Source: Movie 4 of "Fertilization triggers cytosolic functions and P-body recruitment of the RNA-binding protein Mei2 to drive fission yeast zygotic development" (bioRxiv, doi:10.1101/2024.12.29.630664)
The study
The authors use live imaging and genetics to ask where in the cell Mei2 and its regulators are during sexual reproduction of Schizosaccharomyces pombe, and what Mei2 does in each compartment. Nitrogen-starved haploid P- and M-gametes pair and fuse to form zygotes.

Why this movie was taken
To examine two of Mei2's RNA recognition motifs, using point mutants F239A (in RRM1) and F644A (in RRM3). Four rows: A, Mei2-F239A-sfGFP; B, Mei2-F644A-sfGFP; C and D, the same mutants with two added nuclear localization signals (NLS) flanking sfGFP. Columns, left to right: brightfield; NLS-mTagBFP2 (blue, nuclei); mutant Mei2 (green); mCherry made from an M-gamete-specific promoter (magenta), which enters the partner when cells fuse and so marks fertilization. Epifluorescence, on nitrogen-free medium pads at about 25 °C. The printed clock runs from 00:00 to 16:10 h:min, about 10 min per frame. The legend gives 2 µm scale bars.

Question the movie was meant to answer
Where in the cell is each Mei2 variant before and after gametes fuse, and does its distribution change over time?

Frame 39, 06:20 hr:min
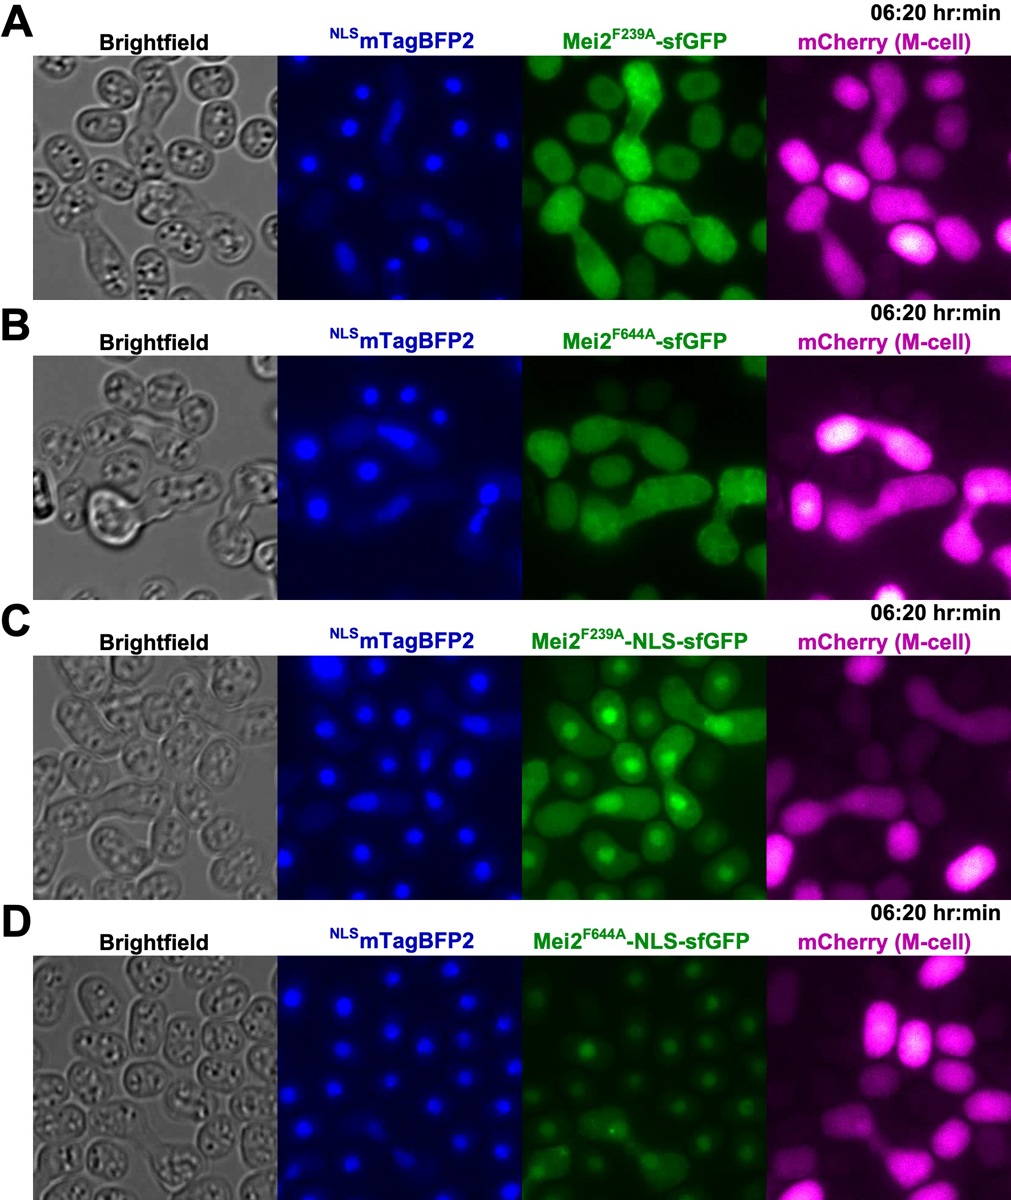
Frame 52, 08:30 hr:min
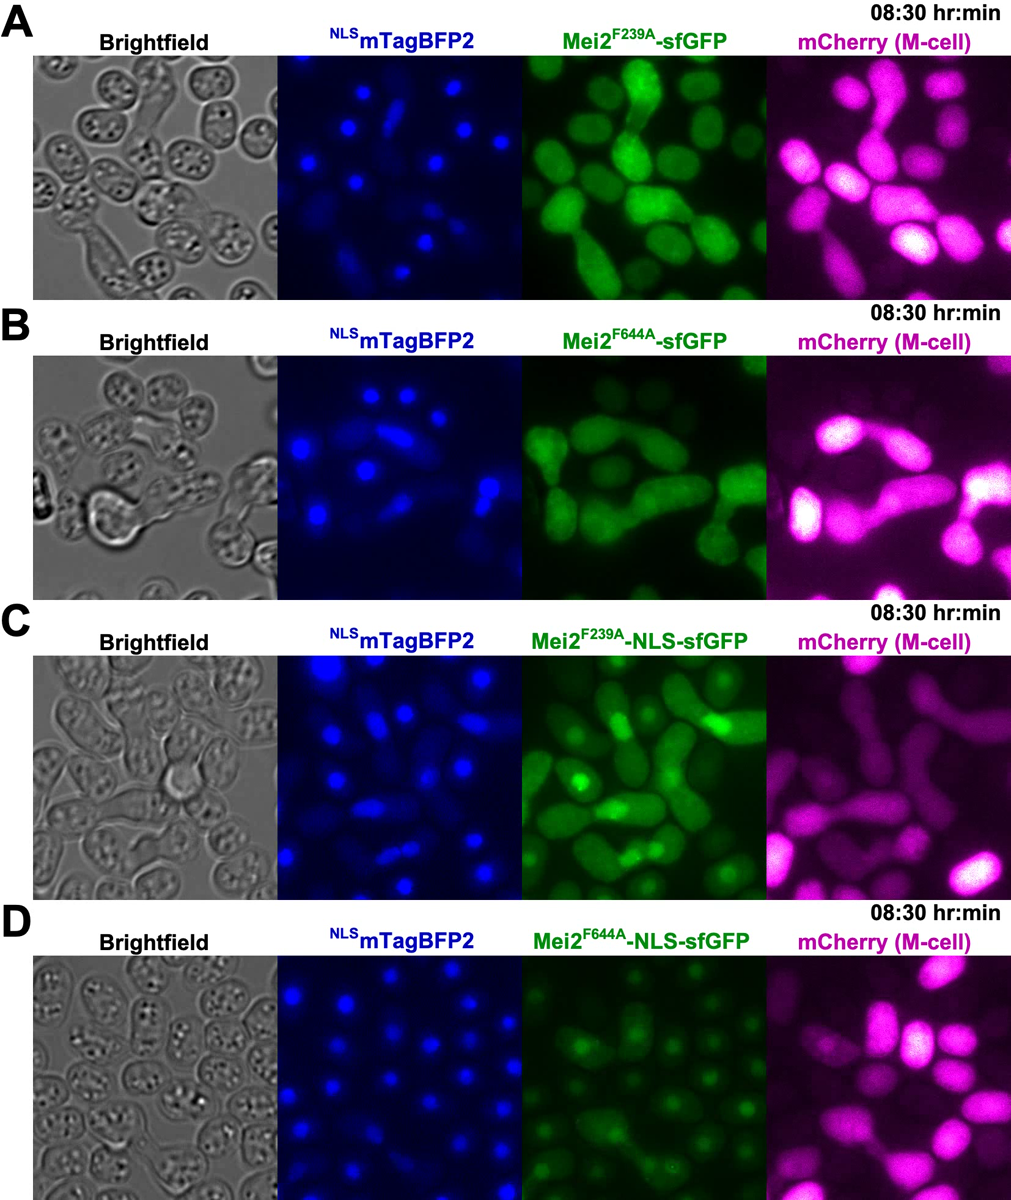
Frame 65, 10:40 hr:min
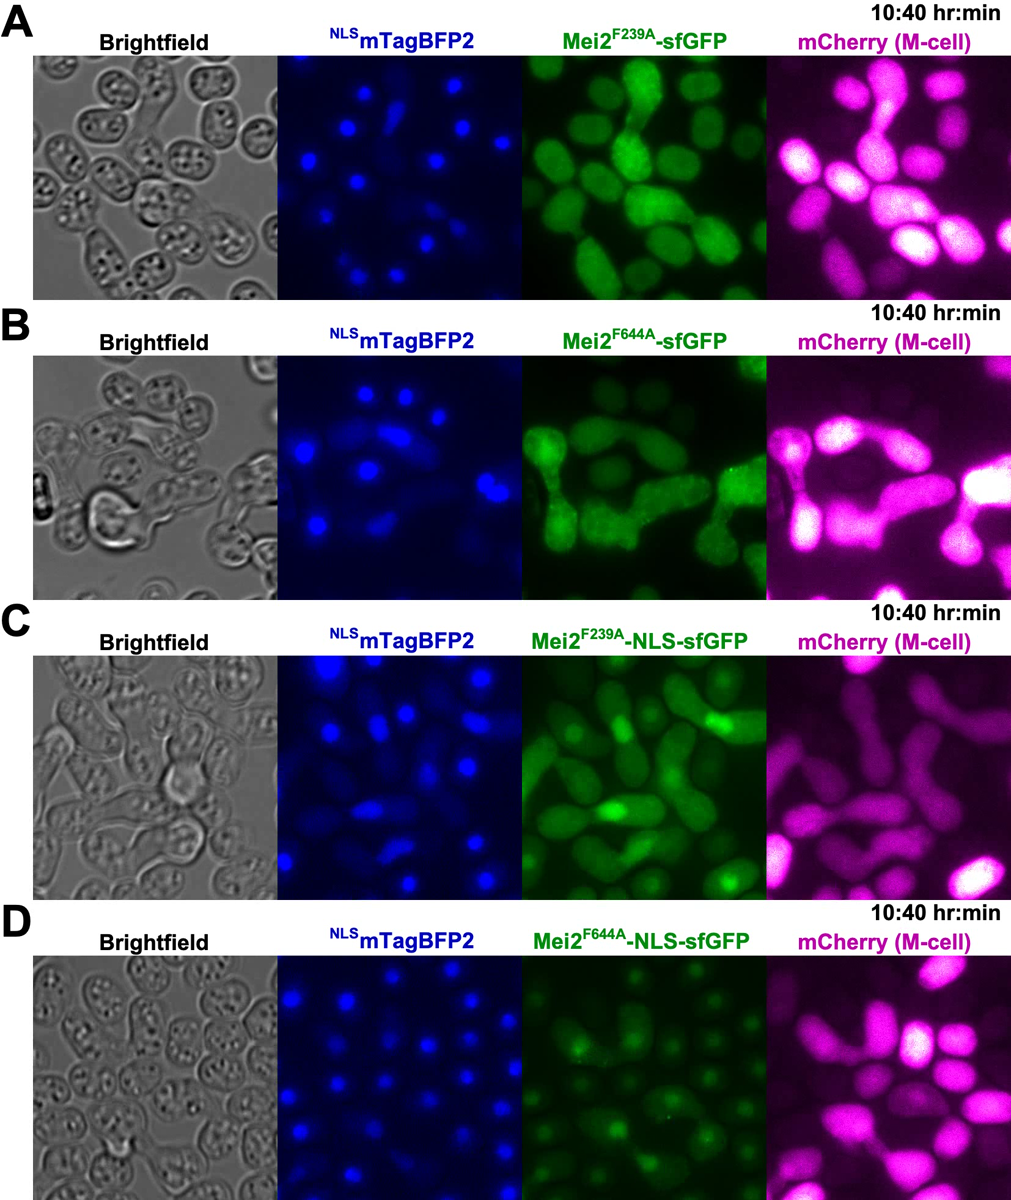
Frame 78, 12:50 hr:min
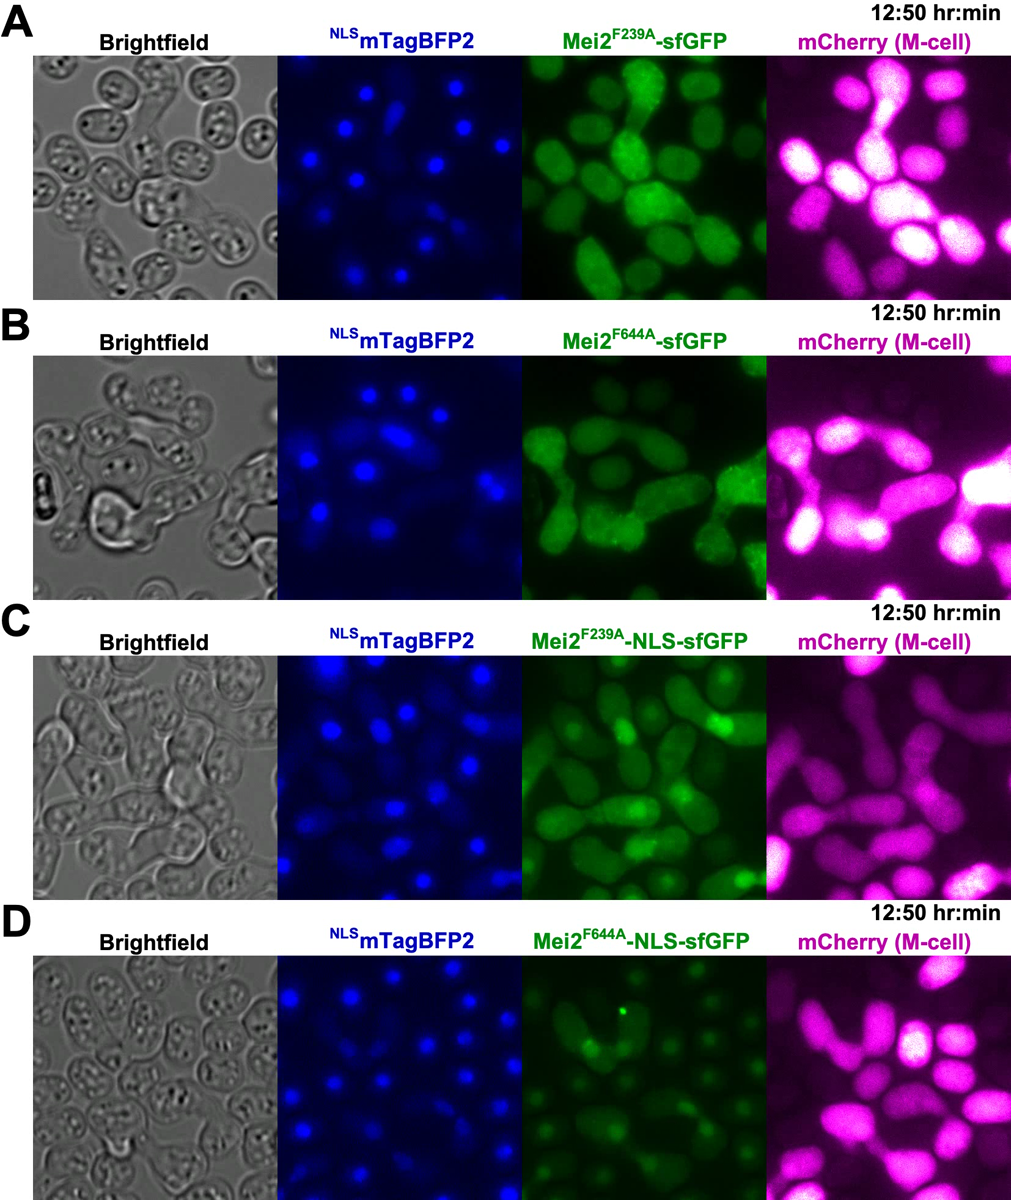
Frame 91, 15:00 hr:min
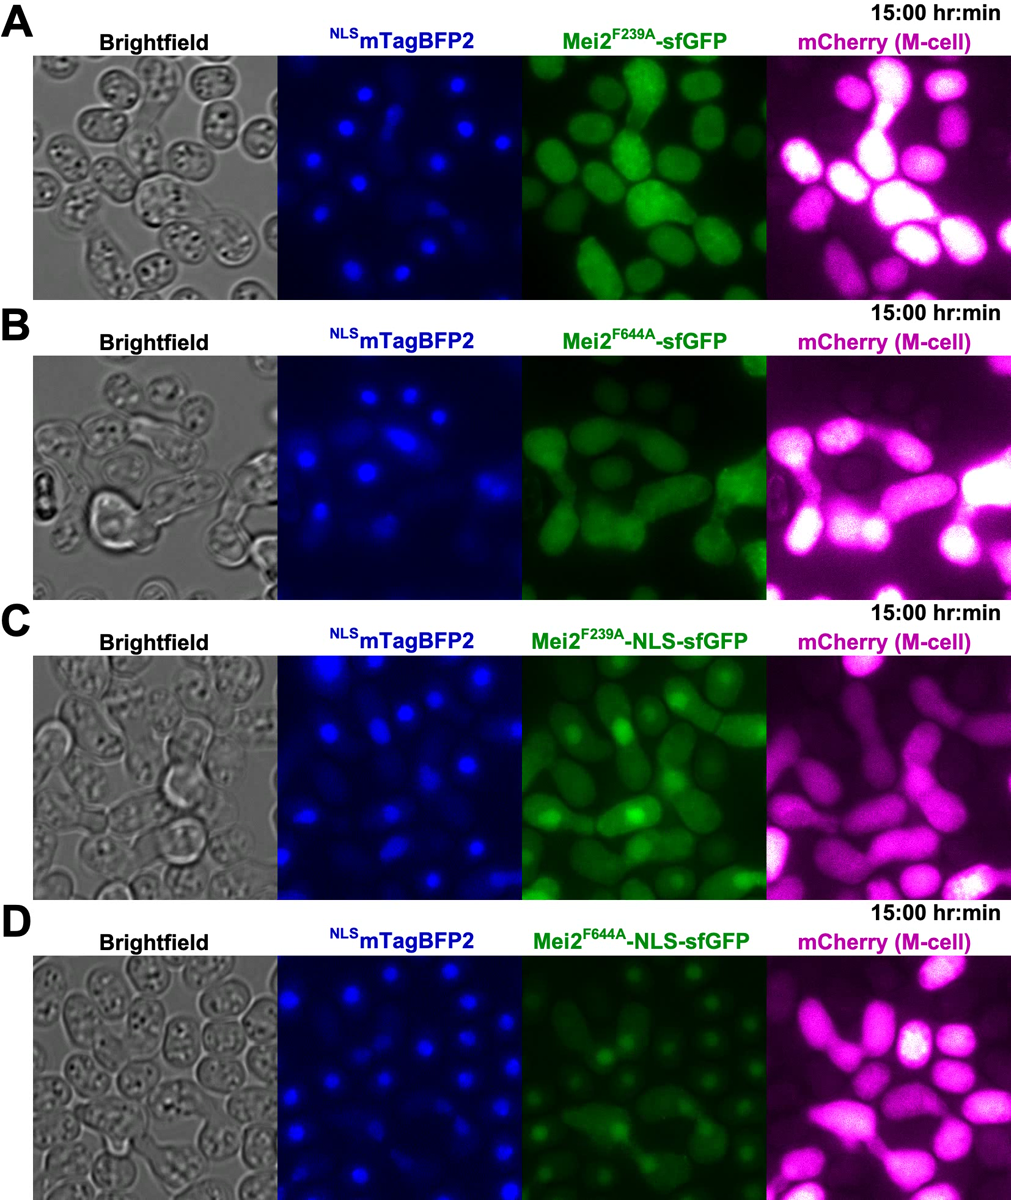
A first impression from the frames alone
Nuclear reporters spill into the cytoplasm just before each zygotic nuclear division, which is odd for closed mitosis. Seen in frames and notes: in all three dividing F239A zygotes, the compact NLS-mTagBFP2 signal blurs through the cell for tens of minutes before two nuclei appear. In row C, Mei2-NLS disperses with it; at 12:00 the zygote is almost uniform. Neighbouring unfused nuclei stay sharp, so field-wide focus loss does not explain it. Established: S. pombe mitosis is closed and NLS reporters normally stay largely nuclear, whereas nuclear proteins disperse through an intact-looking envelope at anaphase of meiosis II. Inference: this septating division may be a hybrid that keeps a meiosis-like loss of the nuclear barrier, or the post-karyogamy envelope may be fragile. Dispersal before segregation differs from the anaphase II timing, so the resemblance is only partial.

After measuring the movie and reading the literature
Nuclear reporter spills before mutant zygotes divide
In 3 of 3 fission yeast mutant zygotes that divided in two, a nucleus-targeted fluorescent protein spilled through the cell for about 30-50 minutes and then returned, unlike 4 of 4 ordinary divisions of unmated cells but much like 4 of 4 normal zygotes around their first meiotic division; the cause is untested.

What is missing comes first. No matched diploid mitosis, mei2-delta zygote, or spindle or envelope marker is available in these movies, so cause and spindle stage are untested. The event rests on three cells in one movie.

The blue observation holds. In 3 of 3 F239A zygotes that divide in two, the NLS-mTagBFP2 peak-to-median ratio drops to 2.5, 2.25 and 1.9 for about 50, 30 and 40 min, then recovers as two bodies appear. Total blue falls only 3-6% while the cytoplasm brightens. Five zygotes not seen to divide show no comparable dip. This is mainly redistribution, with a small focus contribution possible.

The green observation does not support barrier loss. Mei2-F239A-NLS-sfGFP lags behind the blue reporter in both zygotes. In 2 of 2 ordinary divisions of unmated cells in the same row it is also lost, from 3.4 to 1.4 and 4.9 to 1.7, while blue stays compact. Its loss is therefore not special to zygotes, and I withdraw any inference about permeability from it.

Two comparisons place the blue event. First, 4 of 4 divisions of unmated cells keep bright compact nuclei up to the split, two of them carrying F239A-NLS in the same field. The mutation alone is thus insufficient. Cytoplasmic blue does rise modestly in all four, so the contrast may be one of degree. Second, 4 of 4 wild-type zygotes in Movie 1 fall from 4.8-5.9 to 2.2-3.0 before two bodies are resolved around meiosis I, and to 1.3-1.6 at meiosis II. Three of four overlap the mutant range; one (2.97) does not, and one mutant (1.94) is lower than all four. A compact nucleus stays visible in wild type, so the mutant may be worse affected.

Published work describes such mixing at anaphase II and says transport is kept in mitosis and meiosis I. The mitosis-like division itself is known: a third of mei2-delta zygotes divide this way. What is left as new is the dispersal before it.

I favour a retention loss at the zygote's first M-phase (about 50%), ahead of rupture or pole-insertion failure (17%), a stronger version of ordinary mitotic leak (15%) and borrowed vNEBD (13%). The source paper's Figs 2, 4, 7, S2, S4 and S7 and the passages read do not report it. Mitotic diploids and mei2-delta zygotes imaged each minute with an envelope and spindle marker would decide.

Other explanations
1. Rupture or faulty spindle-pole insertion after karyogamy. For: abrupt one-frame drop, three bodies in row A. Against: complete return in 3 of 3. No marker. About 17%.
2. Mutant borrowing of the anaphase II programme (virtual nuclear envelope breakdown, vNEBD). For: C2 depth approaches wild-type meiosis II (1.3-1.6); excess Sid1 causes early leakage in meiosis I. Against: precedes two bodies, and wild-type meiosis I shows most of it. About 13%.
3. Quantitatively stronger version of the partial leak in any closed division, set by cell size, ploidy or slow starved M-phase. For: cytoplasm rises in 4 of 4 ordinary divisions. Against: peaks stay high there. About 15%.
4. Focus, bleaching, lysis or display. For: totals fall 3-6%. Against: cytoplasm rises in the same cell, staggered onset in one field, recovery, no lysis. About 5%.
Failed precocious meiosis I is not excluded and would fit the best explanation.

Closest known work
PMC7815208 (opened by passages), the nearest: one-third of mei2-delta zygotes divide mitotically with a spindle, ring and septum, dependent on Mei3. Left as new: NLS-reporter dispersal before such a division, in 3 of 3 F239A zygotes; their Uch2-mCherry images were not examined.
PMC4735346 (opened by passages): vNEBD in anaphase II; transport said to be maintained in closed mitosis and meiosis I; nup132 deletion or Sid1 overexpression leaks in meiosis I. Left: genotype, stage, and the fall around wild-type meiosis I, which is in tension with that statement.
PMC7712896 (opened by passages): Rpn11 disperses and returns at anaphase II; a small cytoplasmic fraction in meiosis I not excluded; Spo5 needed for vNEBD.
Not opened: PMC11253665, PMC11148042 (search results).

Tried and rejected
My earlier inference of graded permeability from the Mei2-NLS lag: rejected, because Mei2-NLS is lost and returns slowly in 2 of 2 ordinary divisions too. Reader's co-dispersal of Mei2-NLS: rejected as barrier evidence. Reader's premise that dispersal is odd before a zygotic division: weakened by 4 of 4 wild-type zygotes. Duplicate frames: none identical. mei3-delta and F644A zygotes: no completed division seen, so uninformative about division. Dark nuclear centres in some of my mei3-delta panels were integer wrap in my plotting; redrawn for Movies 1 and 2 in a check. Automatic split detection also picked up moving meiotic nuclei and karyogamy, so I kept only four visually checked divisions. Movies 6 and 7: no usable inert NLS control.

